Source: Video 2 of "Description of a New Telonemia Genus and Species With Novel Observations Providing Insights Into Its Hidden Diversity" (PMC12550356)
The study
The authors isolate three strains of telonemids, small free-living flagellated protists that feed by phagocytosis, from Mediterranean and Antarctic seawater. They describe their shape, size and behaviour and place them in a ribosomal gene tree.

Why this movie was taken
It is part of the description of the behaviour of Telonema blandense (strain BEAP0082, from Blanes Bay, Spain). The cells are untreated and unlabelled, in a mixed culture that also holds bacteria and other eukaryotes. They are pear-shaped or ovoid, about 6.4 × 3.4 µm, with two flagella and a food vacuole lying towards the posterior part of the cell. Single panel, grey-scale differential interference contrast (DIC), 63× oil lens on an inverted microscope; there is no fluorescent marker. 151 frames cover 1.37 h, which works out at about 33 s per frame; playback is accelerated 230×. No clock is printed. Scale bar 5 µm.

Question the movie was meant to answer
How do the cells and their food vacuoles behave over time, and does anything change in their shape, contents or surroundings?

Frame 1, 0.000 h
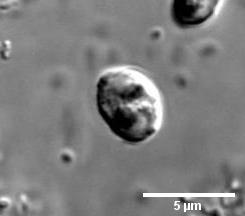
Telonema blandense is a single-celled predator that takes in smaller cells by phagocytosis. It seals prey in a membrane-bound food vacuole, and in phagotrophs generally that vacuole is then acidified, receives digestive enzymes, and shrinks or expels its residue as nutrients are absorbed. Two flagella normally drive swimming. With no label, DIC contrast comes from gradients in refractive index, so it can outline a dense vacuole but cannot report digestion directly. Following untreated cells for over an hour tests whether the vacuole and the cell around it are stable or remodel.

At the start, the central cell is intact and ovoid with a smooth, continuous boundary. It measures roughly 4.7 by 3.5 µm, as wide as the species average but shorter, perhaps because it has rounded up or lies tilted to the focal plane. Its interior is crowded: a large rounded body fills much of one half, probably the food vacuole, separated by a bright band of strong contrast from another dense region that could be the nucleus or a second vacuole. No flagella are resolved, so I cannot confirm which end is posterior or whether they are beating. Another similar-looking cell lies nearby, cut off by the field edge, and the small particles around them are probably bacteria, potential prey, though none is visibly being engulfed.

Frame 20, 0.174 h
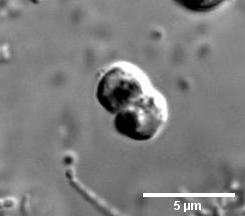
The cell is probably dividing. A furrow is pinching it across the middle, along the bright band noted earlier, into two lobes of similar size. One flank first flattens and dents slightly, is clearly notched by 0.146 h, then cuts in sharply within about two minutes, while the opposite flank indents less. Such one-sided ingression fits division in related Telonema, which is longitudinal and, in T. papanine, begins at the front of the cell (PMC8924772). The notched flank may therefore lie near the parent's anterior, though this rounded cell shows no landmark to prove it. The force could come from actomyosin or membrane remodelling; unlabelled DIC cannot tell which. The lobes are still joined.

Each lobe holds its own dense body, so my reading of one vacuole beside a nucleus should be revised: these may be contents already partitioned between two daughters, and T. papanine cells with more than one food vacuole can pass one to a daughter. Nuclear division itself is not resolved. Fine filaments, probably flagella, appear briefly beside both lobes, which would fit flagella being shared between daughters. Expulsion of a large food vacuole is the main alternative, but the lower lobe's granular contents and near-equal size make it less likely.

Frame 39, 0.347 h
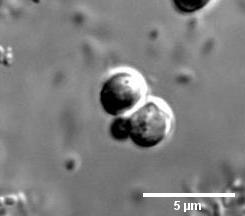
The cell has now split into two rounded daughters, each about 2.5 µm across, which supports division. A continuous boundary replaces the shared cytoplasm at the furrow between about 0.20 and 0.26 h. The daughters stay pressed together, so a thin bridge could persist unresolved.

The lower daughter then pushes its dense body outward. This bulges from its flank by about 0.29 h and is a nearly separate sphere, roughly 1.1 µm wide, by 0.347 h, while the daughter rounds up behind it. It may be a food vacuole stretching the cell surface without leaving, a vacuole or its residue being egested, or a cytoplasmic bleb. In related telonemids the stiff cytoskeletal corset is absent from the ventral side and the posterior end (PMC8924772), so a large vacuole could bulge there. My earlier contrast between division and vacuole expulsion was too strict, and a body that protrudes like this was probably not a nucleus.

From 0.274 to 0.311 h the upper daughter draws out toward the dense body, with a thin trailing process at 0.292 h, then rounds up again by 0.320 h. This suggests its cortex can still remodel within minutes; whether the process was a pseudopod or moving flagella is unclear.

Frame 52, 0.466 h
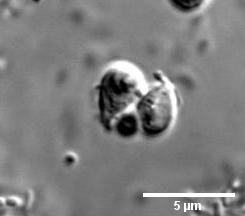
The daughters are leaving their rounded state and taking on polarity, probably rebuilding the pear-shaped form of a feeding, swimming cell. The upper daughter changes most: from 0.365 h it narrows toward the dense sphere, and by 0.466 h it is about 3.8 µm long, with its tapered end alongside the sphere. The lower daughter becomes a slimmer ovoid. Fine filaments and short straight rods, probably flagella, come and go at the upper daughter's tapered end and at the lower daughter's far end, so the two may be oriented in opposite directions. Their changing positions suggest movement, though the cells do not swim apart.

The sphere stays about 1.1 to 1.2 µm wide and loses visible contact with the lower daughter, with a clear gap from about 0.44 h. Its steady, compact form favours a vacuole or its residue over a transient cytoplasmic bleb. Release is not established, because a thin connection above or below the focal plane would not show. The upper daughter's facing side has flattened against the sphere, which could be early contact for phagocytosis or simple crowding; no enclosing cup is visible yet.

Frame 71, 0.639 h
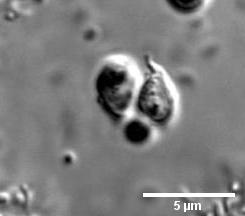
The daughters are separating and taking on the telonemid pear shape, while the dense sphere's release remains uncertain. At 0.493 h the sphere is back against the lower daughter. At 0.521 h, for a single frame, this daughter is one rounded, high-contrast lobe with no separate sphere; the sphere bulges out again from 0.530 h and stands apart by 0.548 h. It may have been briefly drawn back in, which would require a surviving connection, or hidden as the daughter rolled over it. Unlabelled DIC cannot decide between these.

From 0.585 h the sphere shifts away from the upper daughter, whose flattened side rounds out without forming a cup, weakening the idea of phagocytosis.

The lower daughter ends tapered and about 3.3 µm long, with a persistent, shifting projection at its narrow end, probably a flagellum or the rostrum near which flagella insert in other telonemids. A clear gap now runs between the daughters' flanks, although they stay close and are not swimming off.

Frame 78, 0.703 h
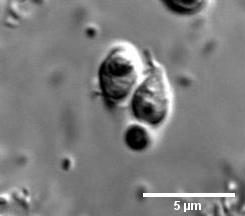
The daughters are sliding past each other rather than parting. The upper daughter and the dense sphere draw apart by about 0.7 µm, mostly by 0.676 h, while the sphere shifts in the same direction as the lower daughter and stays beside its broad end, opposite its projection. This weakens the idea of capture by the upper daughter and suggests the sphere is still attached to its source, by a thin tether, an out-of-focus neck of cytoplasm or a sticky surface, though none is resolved. Its size is steady, with no sign of swelling or breaking up.

Inside the upper daughter, a dense rounded body about 1.4 µm wide becomes better defined at the broader end, where a food vacuole would be expected; a focus shift could explain the sharper outline. The lower daughter keeps a smaller dense spot in its granular cytoplasm.

The lower daughter's main projection persists, and finer strands show beside it from 0.676 h. A short process also flickers on the upper daughter's flank near its tapered end. These are probably flagella moving without driving the cells apart. The gap between the flanks has narrowed again, so separation has stalled.

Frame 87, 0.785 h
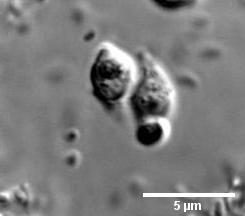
The lower daughter and the dense sphere come back into close contact, at the daughter's broad, probably posterior end. Between 0.703 and 0.712 h, within about half a minute, the sphere swings under that end and the daughter's rounded outline flattens against it. The sphere becomes slightly wider than tall, and the pair holds this arrangement to 0.785 h. Such mutual flattening suggests adhesion or a shared membrane more than loose residue drifting nearby. The sphere may therefore be a food vacuole still held at the posterior, or expelled but tethered. A bright edge runs along both bodies, but DIC shading alone could make them look continuous, and no re-engulfment is visible.

By 0.785 h the lower daughter is longer and more tapered, and the upper daughter has shifted away, reopening the gap and narrowing at its far end. Both cells probably rolled or changed shape. The dense bodies inside look more diffuse, but the lower daughter's projection also blurs, so a tilt or focus change explains this as well as digestion does.

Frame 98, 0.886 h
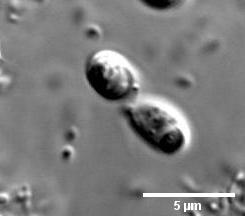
The lower daughter brings the dense sphere back within its own outline, so it is probably a food vacuole that was never fully released. Until 0.840 h the sphere hangs below a notch at the broad end. One flank becomes continuous with the sphere at 0.849 h, while a bright crescent still sets it off on the other side; that crescent then goes in a single step between 0.877 and 0.886 h, leaving one continuous ovoid about 4 µm long with the vacuole at its posterior. This weakens the egestion and residue readings: cortex and membrane probably stayed around the bulging vacuole, then relaxed. In related telonemids the stiff corset leaves the posterior end open (PMC8924772), which could let this end stretch and recover. Re-engulfment through an unseen cup, or overlap in projection, remains possible. A paler centre appears in the vacuole, but focus could explain that as well as digestion.

Meanwhile the daughters pivot from side by side to nearly end to end. The lower daughter's long tip shortens and the upper daughter rounds up, then becomes ovoid. Small projections mark their facing ends at 0.886 h, perhaps flagella or remnants of a cytoplasmic bridge; no continuous bridge is resolved.

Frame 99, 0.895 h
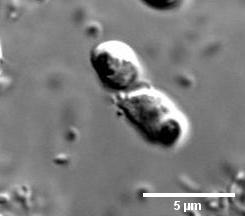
The daughters press together end to end within about half a minute, but they remain two cells. A bright edge still closes the lower daughter's facing end, and the upper daughter keeps its own dark margin above it, so there is no sign of fusion. The lower daughter's facing end changes from narrow to blunt, about 2 µm across, probably through a quick roll or cortical remodelling.

A short curved process now arches between the cells on one flank, and a cluster of small bright and dark spots replaces the single projection on the other. These are probably flagella caught at different positions or curling through focus, though membrane strands or nearby bacteria could look similar. If they are flagella, the facing end is the lower daughter's anterior.

The food vacuole stays inside the opposite, posterior end, which supports retention over egestion. Its paler centre is less distinct, so that feature was probably optical rather than a step in digestion.

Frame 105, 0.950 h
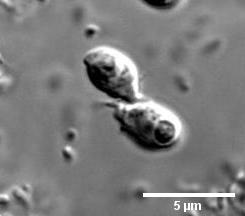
The lower daughter now holds the food vacuole fully inside its posterior cytoplasm, which strengthens the case for retention. From 0.904 h cytoplasm shows on the vacuole's outer side, and by 0.950 h a complete rim encircles it. The vacuole is about 1.1 to 1.2 µm wide. The protruding sphere measured about 1.1 µm at first and up to 1.3 µm while flattened against the cell, a difference that flattening and blur could produce, so real shrinkage is not shown. Its interior goes from dark to mottled grey. I dismissed the paler centre too firmly: it returns over several frames, and could reflect changing contents as well as focus or vacuole rotation.

The daughters part slightly at 0.913 h, with no bridge resolved, then touch again by 0.922 h. The upper daughter then elongates, and by 0.950 h its narrow tip meets the lower daughter, suggesting adhesion or a thin remaining link. Its ring-like inner body, clear from 0.913 to 0.941 h, could be a vacuole or nucleus. Beside the contact, the lower daughter's narrow end shows a fine process just over 1 µm long, probably part of a flagellum, supporting that end as anterior.

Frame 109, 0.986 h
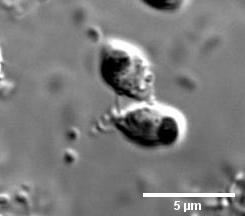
The daughters stay linked at their facing ends while the lower one keeps an active flagellum there. Its fine process changes position in every frame: it swings from sideways to down along the flank, curves away, then becomes a beaded, wavy trail by 0.986 h. This supports that end as anterior, though the beading could be one flagellum beating while the image was captured.

The upper daughter stays tapered until 0.968 h, then within about a minute its tip becomes broad and blunt. A round body about 0.4 µm wide appears beside the contact at 0.977 h, and a similar one lies on its flank at 0.986 h: perhaps a vesicle, bleb or bacterium, with no engulfment visible. Fine strands now span the reopened gap, probably flagella or stretched membrane links.

The food vacuole remains posterior and about 1.1 µm wide, but turns uniformly dark again. I gave its mottling too much weight: so quick a reversal suggests rotation or focus more than digestion. The upper daughter's dense body also lies away from its partner, consistent with a posterior vacuole.

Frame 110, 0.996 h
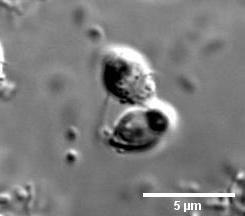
The lower daughter rolls and shortens within about half a minute, bringing its vacuole-bearing posterior shoulder against the upper daughter's blunt end. Its narrow anterior becomes rounder, and the food vacuole shifts along with the rest of the cell, so whole-cell rotation explains the move better than transport through the cytoplasm. The vacuole is still dark and about 1.1 µm wide, with only a small paler spot, so digestion is not evident. My "linked at their facing ends" no longer fits: the lower daughter's flank and posterior now make the contact.

The beaded trail is gone, which supports a moving flagellum over a fixed structure. A fine, nearly straight strand, almost 2 µm long, now runs from the upper daughter's flank toward a small round body at the lower daughter's anterior. It could be a flagellum, a stretched membrane tether or a thread-like pseudopodium: settled cells of this species can hold a similarly thin, straight thread out from the broad end, and T. papanine attaches to surfaces with one (PMC8924772). Its straightness hints at tension, but its attachment at either end is unclear. The round body may be a curled flagellum, vesicle or bacterium.

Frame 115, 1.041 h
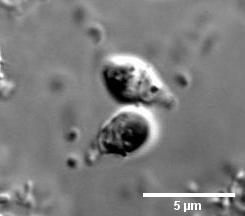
The daughters are each rebuilding a polar, pear-shaped form, and their narrow ends now point in roughly opposite directions. The upper daughter changes abruptly: its blunt end only tapers beside the contact until 1.032 h, then within about half a minute extends past its partner as a snout, making the cell about 4.4 µm long. This is probably its anterior, freed by a roll or by cortical remodelling. A dark spot about 0.4 µm wide at the snout's base could be a vesicle or granule coming into focus; no uptake is visible.

The straight strand is gone by 1.005 h and the cells do not spring apart, which weakens my suggestion of a tether under tension and favours a moving flagellum, though a retracted pseudopodium or a broken thread remains possible. The lower daughter's anterior process becomes wavy, then bends backward by 1.041 h, again probably flagellar.

The lower daughter keeps its vacuole dark and near the contact until 1.032 h, when its outline then blurs into the surrounding cytoplasm. The whole cell shifts at the same step, so rotation is likelier than digestion.

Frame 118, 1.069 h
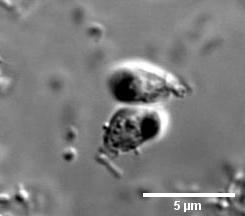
The daughters now lie flank to flank and head to tail, each with a food-vacuole-like body at its broad posterior. The upper daughter swings slightly, and its snout changes shape frame by frame: beaded at 1.050 h, a rounded knob at 1.059 h, then slim and twisted. This suggests a flexible rostrum with flagella moving around it, as in T. papanine, whose immobile cells wrap their flagella around the rostrum (PMC8924772), though tilt contributes. The dark spot at its base lasts three frames before disappearing at 1.069 h, which fits an internal granule leaving focus more than prey uptake.

The lower daughter's vacuole regains a sharp outline, 1.1 to 1.4 µm across, so its earlier blurring was not digestion. Granules also sharpen in the same half minute, again pointing to focus or a roll. Short processes stud its anterior, perhaps flagellar loops or attached bacteria. Beside them, a straight rod about 1.7 µm long replaces the wavy process. Its even width and blunt ends resemble a bacterium, but similar straight rods came and went at the daughters' anterior ends around 0.37 to 0.41 h, so a straightened stretch of flagellum is more likely. No engulfment is visible.

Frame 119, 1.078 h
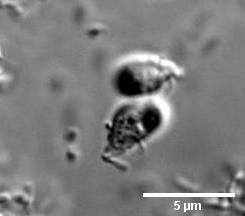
The daughters move together by about 0.3 to 0.4 µm within half a minute, while most nearby particles barely shift, so they probably still adhere or share an unresolved link. The lower daughter's anterior stays almost in place as its vacuole-bearing posterior moves, so the cell tapers and lengthens slightly. That fits recovery of the pear shape, though a roll could contribute.

The upper daughter's snout lifts and looks shorter, and a fine curved filament about 1 µm long now loops from its base. This is probably a flagellum, inserted where telonemid flagella are expected, which strengthens the view of that end as anterior.

The rod at the lower daughter's anterior swings to a shallower angle but stays straight, with its near end beside the cell tip. That pivoting suggests attachment at one end, as expected of a stiff-looking flagellar segment; a stuck bacterium remains possible, and no engulfing cup is visible. The food vacuole stays dark and similar in size. A bright fleck beside it could be a refractile granule or an overlying structure, but does not show digestion.

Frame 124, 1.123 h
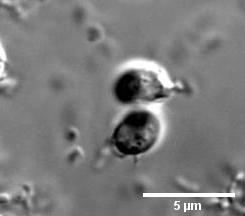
The lower daughter swings its anterior sideways, then rounds up, while its vacuole-bearing posterior stays against the upper daughter. It keeps a tapered ovoid form until 1.105 h, turns within the next half minute, and by 1.123 h is nearly circular, about 2.5 µm across. Tilting end-on is the simplest explanation, though cortical rounding could contribute. The food vacuole changes from a round body to a flattened cap beneath the contact, which could be a tilted view or compression; a paler centre at 1.105 h disappears again, so digestion is still not shown.

The straight rod is gone by 1.087 h, replaced by irregular loops and then a beaded process at 1.114 h, which strengthens the case for a flagellum over a stuck bacterium, though one could have detached. That process reaches toward a nearby particle, which remains in place afterward, so no prey was captured.

The upper daughter blunts from 1.096 to 1.114 h, then tapers again. A blurred process persists beyond its anterior throughout, suggesting that the rostrum and flagella tilted out of focus rather than retracted.

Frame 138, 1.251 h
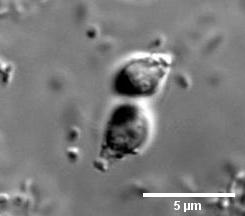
The lower daughter regains its pear shape with the food vacuole intact, then partly rounds up again, so both forms are probably views of a rolling, flexible cell. It tapers by 1.169 h, is about 4 µm long including a knobbed tip by 1.187 h, holds that form until 1.224 h, then shortens to a blunt ovoid by 1.251 h. Its vacuole is once more a sharp sphere about 1.1 µm wide at 1.169 h, so the earlier flattened cap was tilt rather than lasting compression. The mottling afterward fades again and shows no clear digestion.

Fine straight strands cross its flank and reach past the cell edge between 1.169 and 1.196 h, probably flagella. The tip knob resembles the knobbed, branched anterior of other settled cells of this species, so it is probably the rostrum with its flagella. It blurs from view at 1.233 h; a small body then lies beside the anterior, perhaps a curled flagellum or bacterium, with no uptake visible.

The upper daughter swings its snout upward, clearly by 1.215 h, leaving behind an elongated body that wobbles in place. I probably misread part of its "blurred process": this looks more like a nearby bacterium than a flagellum. The daughters still adhere near their posteriors.

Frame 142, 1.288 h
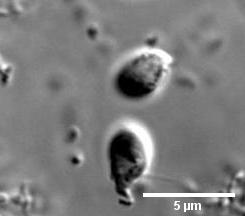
The daughters finally come apart, probably completing the division that began with the furrow. They stay pressed together until 1.270 h, then part within about half a minute, and by 1.288 h a gap of 1 to 2 µm separates them, its edges blurred by the DIC rim. The lower daughter makes most of the move, travelling about 1.4 µm with its anterior leading, while nearby particles hardly shift. Both facing posteriors round out on parting, which fits release of adhesion or of a thin last bridge; no strand is resolved across the gap. Flagellar beating or pulling by the lower daughter could supply the force.

Its anterior carries a bent process joined to the small terminal body, and both travel with the cell, so that body is probably a flagellar loop or attached bacterium rather than a loose neighbour. A fine filament over 2 µm long, probably a flagellum, extends sideways at 1.288 h.

The dark vacuole stays posterior as the cell leaves. Its edge blurs at the last step, perhaps through rolling, with no sign of egestion.

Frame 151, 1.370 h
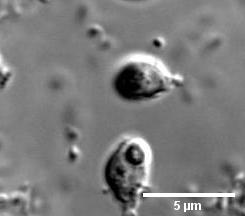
The daughters end the movie as two separate, polarised cells, which strengthens the case for completed division. No bridge spans their roughly 2 µm gap, and neither rounds up or lyses.

The upper daughter turns its anterior from 1.315 h and shows a tapered snout with a knobbed tip by 1.343 h, which then persists. This is probably a roll plus rostrum extension. The elongated body ahead of it curves, then lies against the tip, so my preference for a bystander bacterium was too firm: it could be flagellar, or a bacterium touched by the snout. No uptake is visible.

The lower daughter holds still until 1.343 h, then rolls within half a minute and shifts slightly away. Its sideways filament has already faded; fine processes now flank its anterior, perhaps the two flagella. By 1.370 h its food vacuole is a sharp sphere, about 1 µm wide, inside the posterior. It has therefore survived division, bulging and separation with no clear shrinkage. Its pale centre still cannot establish digestion.

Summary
*Telonema blandense* feeds by phagocytosis, enclosing prey in a vacuole that phagotrophs generally acidify and digest. Here one cell probably divides into two daughters that each carry a dense body, and the lower daughter's body bulges out and returns. The intact ovoid at 0 h furrows by 0.174 h, first from one flank, and becomes two rounded daughters by about 0.26 h. At 0.29–0.35 h the lower daughter pushes out a dense sphere about 1.1 µm wide. The sphere stays beside it (0.703 h), except when briefly hidden near 0.52 h, and lies within its outline by 0.886 h, with cytoplasm around it by 0.950 h. This was probably a bulging or tethered food vacuole drawn back in, though release and re-engulfment remain possible.

Meanwhile both daughters rebuild a pear shape with fine anterior processes, probably flagella. They slide, roll and adhere for about an hour, lie head to tail by 1.07 h, then part within about a minute at 1.270–1.288 h. Both remain polarised and separate at 1.370 h.

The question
The movie answers partly. It clearly shows changing cell shape and number: one ovoid (0 h), a furrow (0.174 h), two rounded daughters (0.347 h), tapered cells (0.703, 0.950 h) and two separated pears (1.370 h). One dense body clearly moves from outside the lower daughter's outline (0.703 h) to inside its posterior (0.950, 1.370 h). Its identity as a food vacuole, and whether it ever fully left, are less certain. Its apparent width varies between about 1.1 and 1.3 µm with flattening and focus, and its mottling comes and goes, so digestion is not shown. The surroundings change little: nearby particles shift or come into focus, but no prey uptake is visible.

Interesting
1. The food vacuole may bulge out and return after division. In related telonemids the stiff corset leaves the ventral side and posterior end open (PMC8924772), so a soft patch there could yield and recover; incomplete egestion or re-engulfment are alternatives. Confidence is high for the change in position, moderate for retention. A membrane dye with labelled prey, imaged in 3D, would show whether membrane always encloses it.

2. The daughters stay together for about an hour after the furrow closes, then part abruptly, the lower one moving away anterior first. A late bridge may persist until flagella pull it apart, or the surfaces may simply adhere. Confidence is high for the delay, low for the mechanism. Membrane and tubulin labelling, electron microscopy and high-speed imaging could distinguish these.

3. Each daughter receives one of the parent's two dense regions (0.174 h), and the upper daughter later shows its own rounded body at the broad end (0.703, 0.932 h), yet only the lower daughter's body protrudes. If both are food vacuoles, the sisters share the reserves; in *T. papanine* a cell with more than one vacuole can pass one to a daughter (PMC8924772). The upper body could instead be a nucleus. Confidence is low. Fluorescent prey and a DNA stain followed through many divisions would test it.

